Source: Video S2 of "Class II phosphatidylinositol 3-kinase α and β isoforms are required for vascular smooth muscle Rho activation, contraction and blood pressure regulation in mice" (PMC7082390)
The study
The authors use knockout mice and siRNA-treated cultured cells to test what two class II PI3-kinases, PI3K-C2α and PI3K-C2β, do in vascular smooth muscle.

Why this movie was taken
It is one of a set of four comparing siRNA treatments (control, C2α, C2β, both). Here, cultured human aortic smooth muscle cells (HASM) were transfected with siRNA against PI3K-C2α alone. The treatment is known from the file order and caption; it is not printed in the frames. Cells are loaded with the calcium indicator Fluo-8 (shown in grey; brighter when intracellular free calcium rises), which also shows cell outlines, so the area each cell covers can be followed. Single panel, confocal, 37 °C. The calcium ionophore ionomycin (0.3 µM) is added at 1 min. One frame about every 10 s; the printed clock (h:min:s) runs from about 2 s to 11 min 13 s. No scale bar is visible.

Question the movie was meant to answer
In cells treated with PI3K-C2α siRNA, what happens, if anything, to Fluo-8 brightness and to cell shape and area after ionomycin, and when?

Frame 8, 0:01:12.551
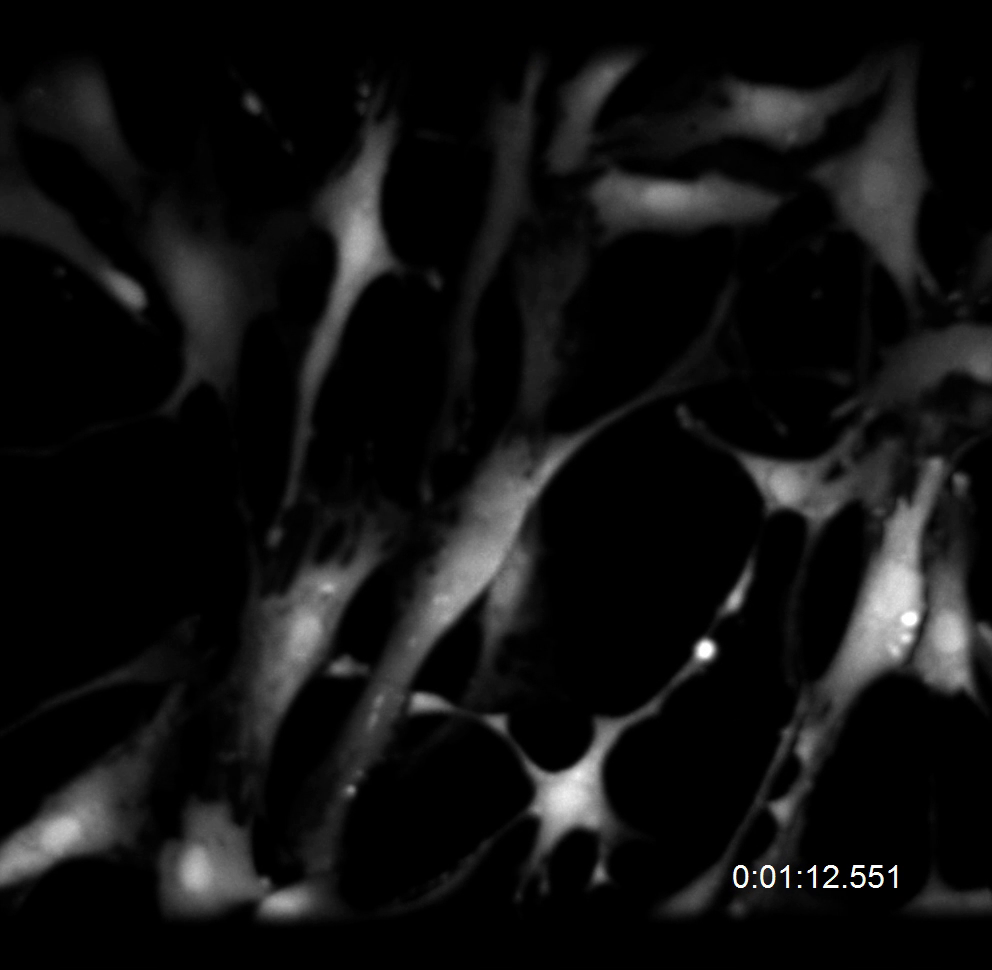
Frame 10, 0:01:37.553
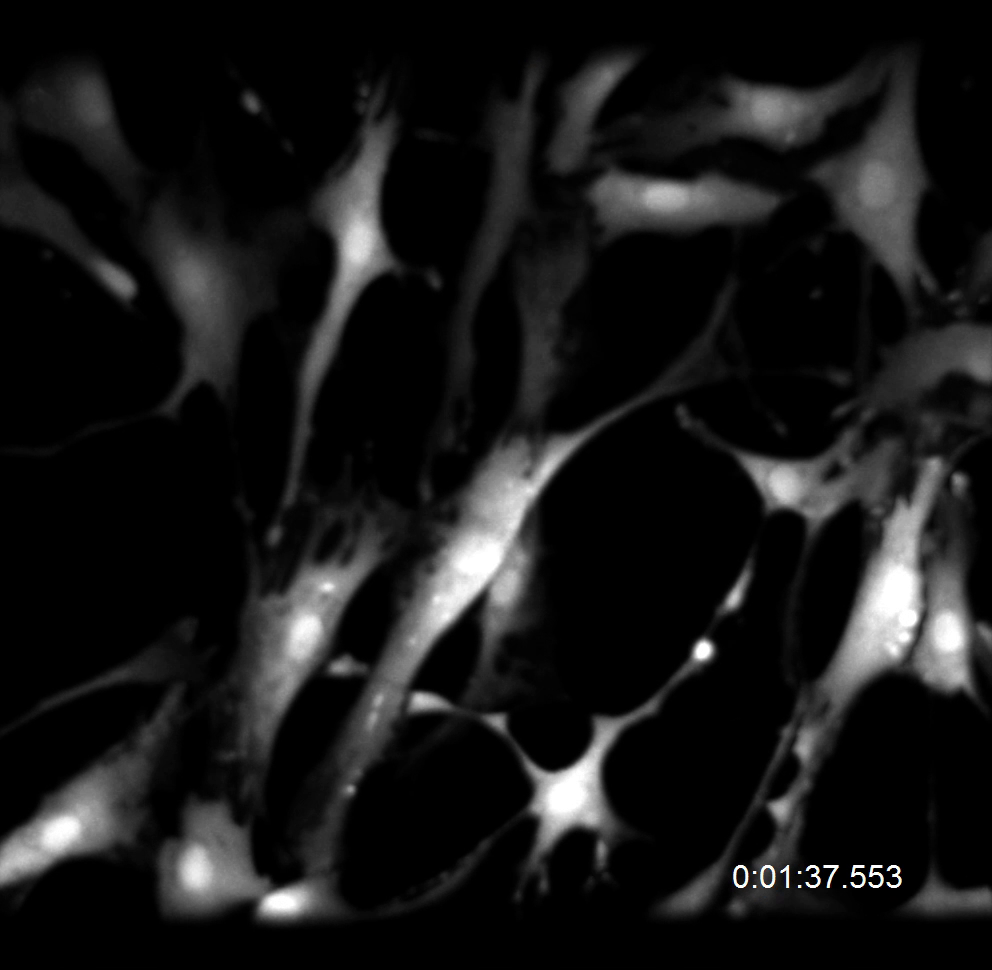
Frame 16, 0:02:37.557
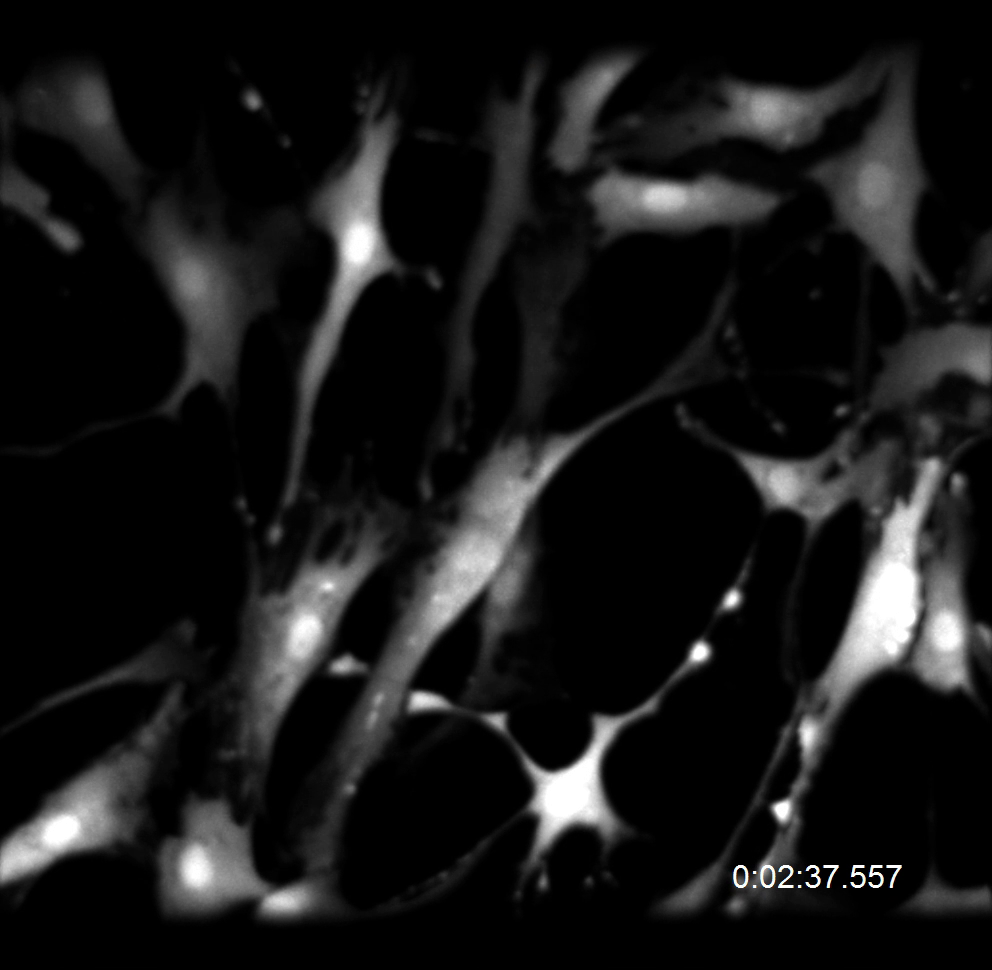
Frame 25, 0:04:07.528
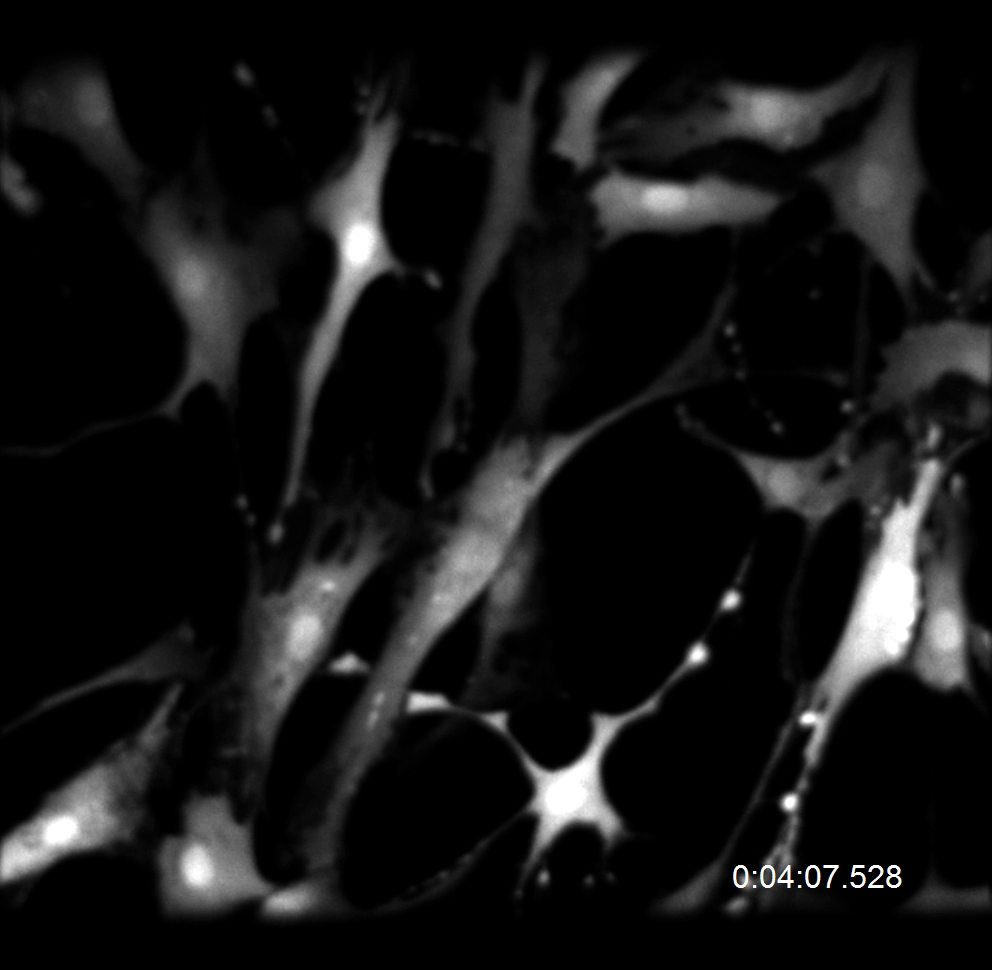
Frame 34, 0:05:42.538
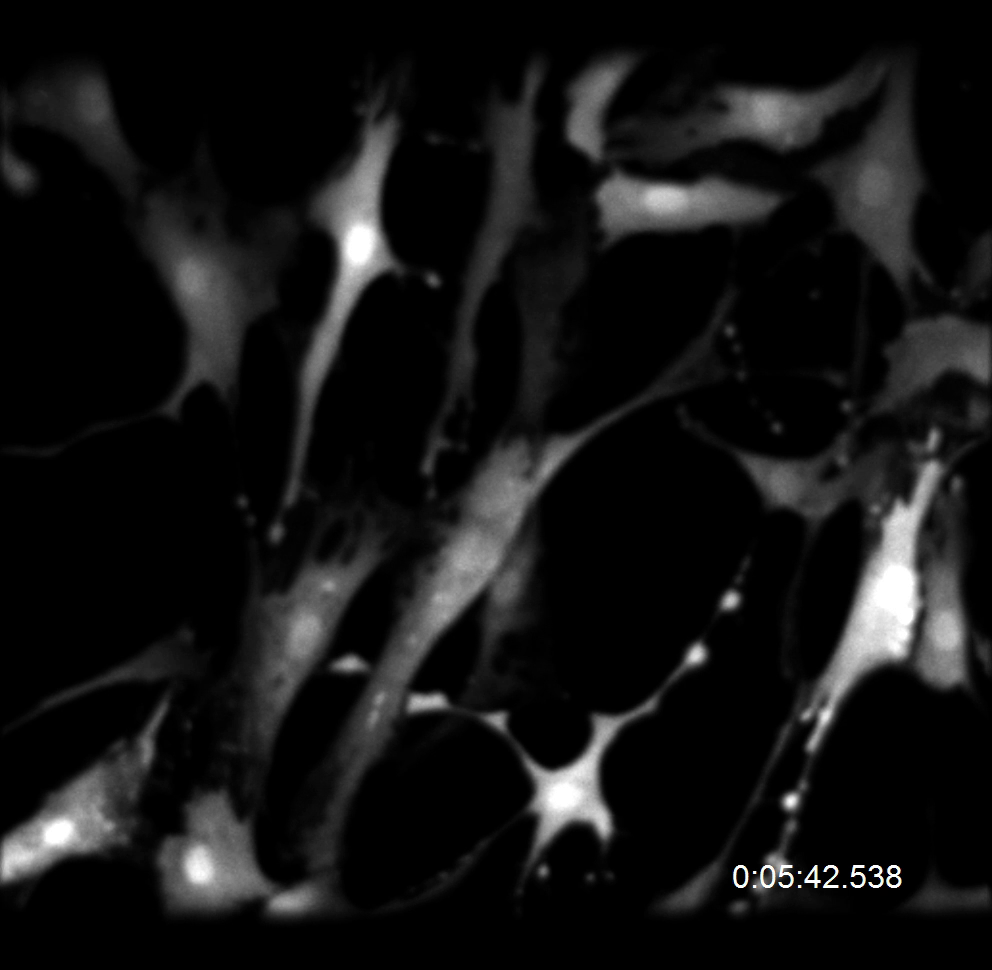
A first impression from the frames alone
Within one field, a strong or long-lasting Fluo-8 response does not predict which cells retract. Frames: the upper spindle stays very bright for many minutes and the stellate cell and central spindle rise strongly, yet all three keep their main bodies and long attachments. The clearest margin losses are in dimmer or weakly responding cells with thin sheets or tails, including one cell that was retracting before ionomycin. Inference: after C2α siRNA, the residual shape change may be set by adhesion strength, thin geometry or uneven knockdown rather than by calcium. Cells with little knockdown could be the ones that still shorten. This is a single-cell comparison that a field-average area would hide. Caution: resting brightness also reflects loading and thickness, and thin sheets retract more visibly.

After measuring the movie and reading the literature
Calcium height does not mark which cells retract
In one field of 19 muscle cells treated to lower PI3K-C2α, the height of a cell's calcium-dye signal did not tell which cells shrank, but how long the signal lasted did go with shrinkage, and control cells showed no positive link with height either.

Two things stand against the finding. The staining and per-cell knockdown tests it needs cannot be run on these movies, and its claim about long-lasting signals came out reversed.

The reader proposed that after PI3K-C2α siRNA the cells with strong or long calcium signals keep their shape while dimmer, weak responders retract. I measured 19 cells. Peak height is not a significant predictor of area loss (rho 0.17 to 0.23 on whole cells, 0.03 on nuclear discs). This is a weak null: 7 of 9 above-median responders lost more than 10% of their area against 4 of 10 others, and 19 cells give only 55% power for a correlation of 0.5.

Two of the three "retained" cells are retained; the stellate cell loses 24%. The named retractors are dim in absolute grey but rank third to fifth in relative rise, and the dim spindle loses most (50%). Several bright cells also retract or bleb. One upper-left cell was indeed withdrawing before ionomycin.

Duration goes with retraction. Using the share of each footprint that empties, which follows the paper's group order where my first measure did not, half-duration correlates at 0.58 (p 0.009), and 0.55 on nuclear discs; 7 of 9 long-signal cells emptied more than 20% against 4 of 10 short-signal cells. My first measure gave a weaker 0.32.

In the companion movies, none of three fields (control, C2β, double) shows a positive link with peak height. The height result is therefore not particular to C2α depletion, as far as one field per condition can show. Uneven knockdown is not needed, though it is untested. A crude thin-sheet measure predicts nothing here but does in the double-knockdown field (0.67).

The ordinary reading is that ionomycin raises calcium in most cells and that later shrinkage depends on other steps as well. The source paper supports this at group level: wide single-cell spreads of area loss and calcium, near-abolished contraction with a Rho-kinase inhibitor, and reduced MYPT1 phosphorylation and RhoA activity after double depletion. It never pairs calcium and area in one cell, nor do the passages I read of two similar assays. That pairing is all that is left as new.

One lead remains: early signal persistence goes with retraction in the control (0.59), C2α (0.55) and C2β (0.71) fields and less clearly in the double (0.25). It is post hoc, depends on the area measure (0.20 in C2α with the first), and a contracting, thickening cell could itself stay bright. Raw data, replicate fields and a volume dye would be needed.

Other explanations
A. Sustained calcium promotes retraction, the opposite of the reader's duration claim (about 30%). For: nuclear-disc persistence (frames 15-20 over peak) against emptied footprint 0.55 (C2α, p 0.019), 0.59 (control, p 0.010), 0.71 (C2β, p 0.006), 0.25 (double, p 0.34). Against: post hoc, many metrics tried and not corrected, one field per condition; with the threshold area measure the C2α nuclear-disc value is 0.20, p 0.42, and the double knockdown -0.10; contraction thickens cells and may itself keep them bright.
B. Measurement limits hide a peak-height effect (about 35%; not exclusive). For: median peak about 1.5 here against a mean of about 2.8 in Fig. 6c, so display intensities are compressed; saturation; power 55% at rho 0.5. Against: the emptied-footprint measure gives field means of 0.29 control, 0.23 C2α, 0.40 C2β, 0.11 double, close to the Fig. 6b means, so the area side works.
C. Uneven C2α knockdown decides who retracts (about 10%). For: about 25% protein remains (Fig. 6a). Against: no positive peak link in control either; paper finds C2α alone not significant. No per-cell test possible.
D. Thin-sheet geometry (about 10% as main driver here). C2α -0.02, p 0.93; but it does predict emptied footprint in the double-knockdown field, 0.67, p 0.003.
E. Ionomycin toxicity, blebbing or dye leak as a contributor (about 30%): blebs seen by eye in the control, C2α and C2β fields, not counted.

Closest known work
Nearest: PMC7082390 (opened), same cells and movies; plots single-cell calcium and single-cell area separately and reports contraction falling with calcium unchanged. What is left as new is only the within-cell pairing, in one field per condition.
PMC6449838 (opened, passages): heterogeneous single-cell calcium and area responses of hiPSC-derived and primary vascular smooth muscle cells to vasoconstrictors; described as separate assays, no within-cell correlation in the passages read.
PMC8419454 (opened, passages): calcium and area contraction to U46619, area averaged per field; no pairing.
PMC4991059 (abstract only): PI3K-C2α and KCl contraction in rat aorta, tissue level.
The literature search was limited to PubMed Central titles and abstracts, six queries.

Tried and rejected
Fixed grey threshold (dimming read as area loss). Threshold relative to cell brightness: it does NOT reproduce the paper's group order (field means control 0.18, C2α 0.15, C2β 0.31, double 0.145) and counts 11/17 double-knockdown cells as losing more than 10%, probably because of dimming into the black floor; the emptied-footprint measure does reproduce it (7/17 over 10%), so I give it more weight. Agreement between the two is 0.78 in the main movie, only 0.34 in the double. Integrated response: 0.45-0.46 (p 0.06, 0.046), nuclear discs 0.35 (p 0.16). Negative peak link in control (-0.53, p 0.02) fades to -0.33 (p 0.17) and -0.12 (discs), so not claimed. Absolute brightness predicts emptied footprint in C2β (0.64, p 0.018) and double (0.50, p 0.039) but not in C2α or control. Border-cell exclusion leaves 10 cells in main. Not possible here: per-cell knockdown, phospho-MLC or paxillin staining; raw intensities; replicate fields. Outlines were not hand-corrected; cell 2 excluded (leaves the field), cell 16 lost to saturation in disc tests.

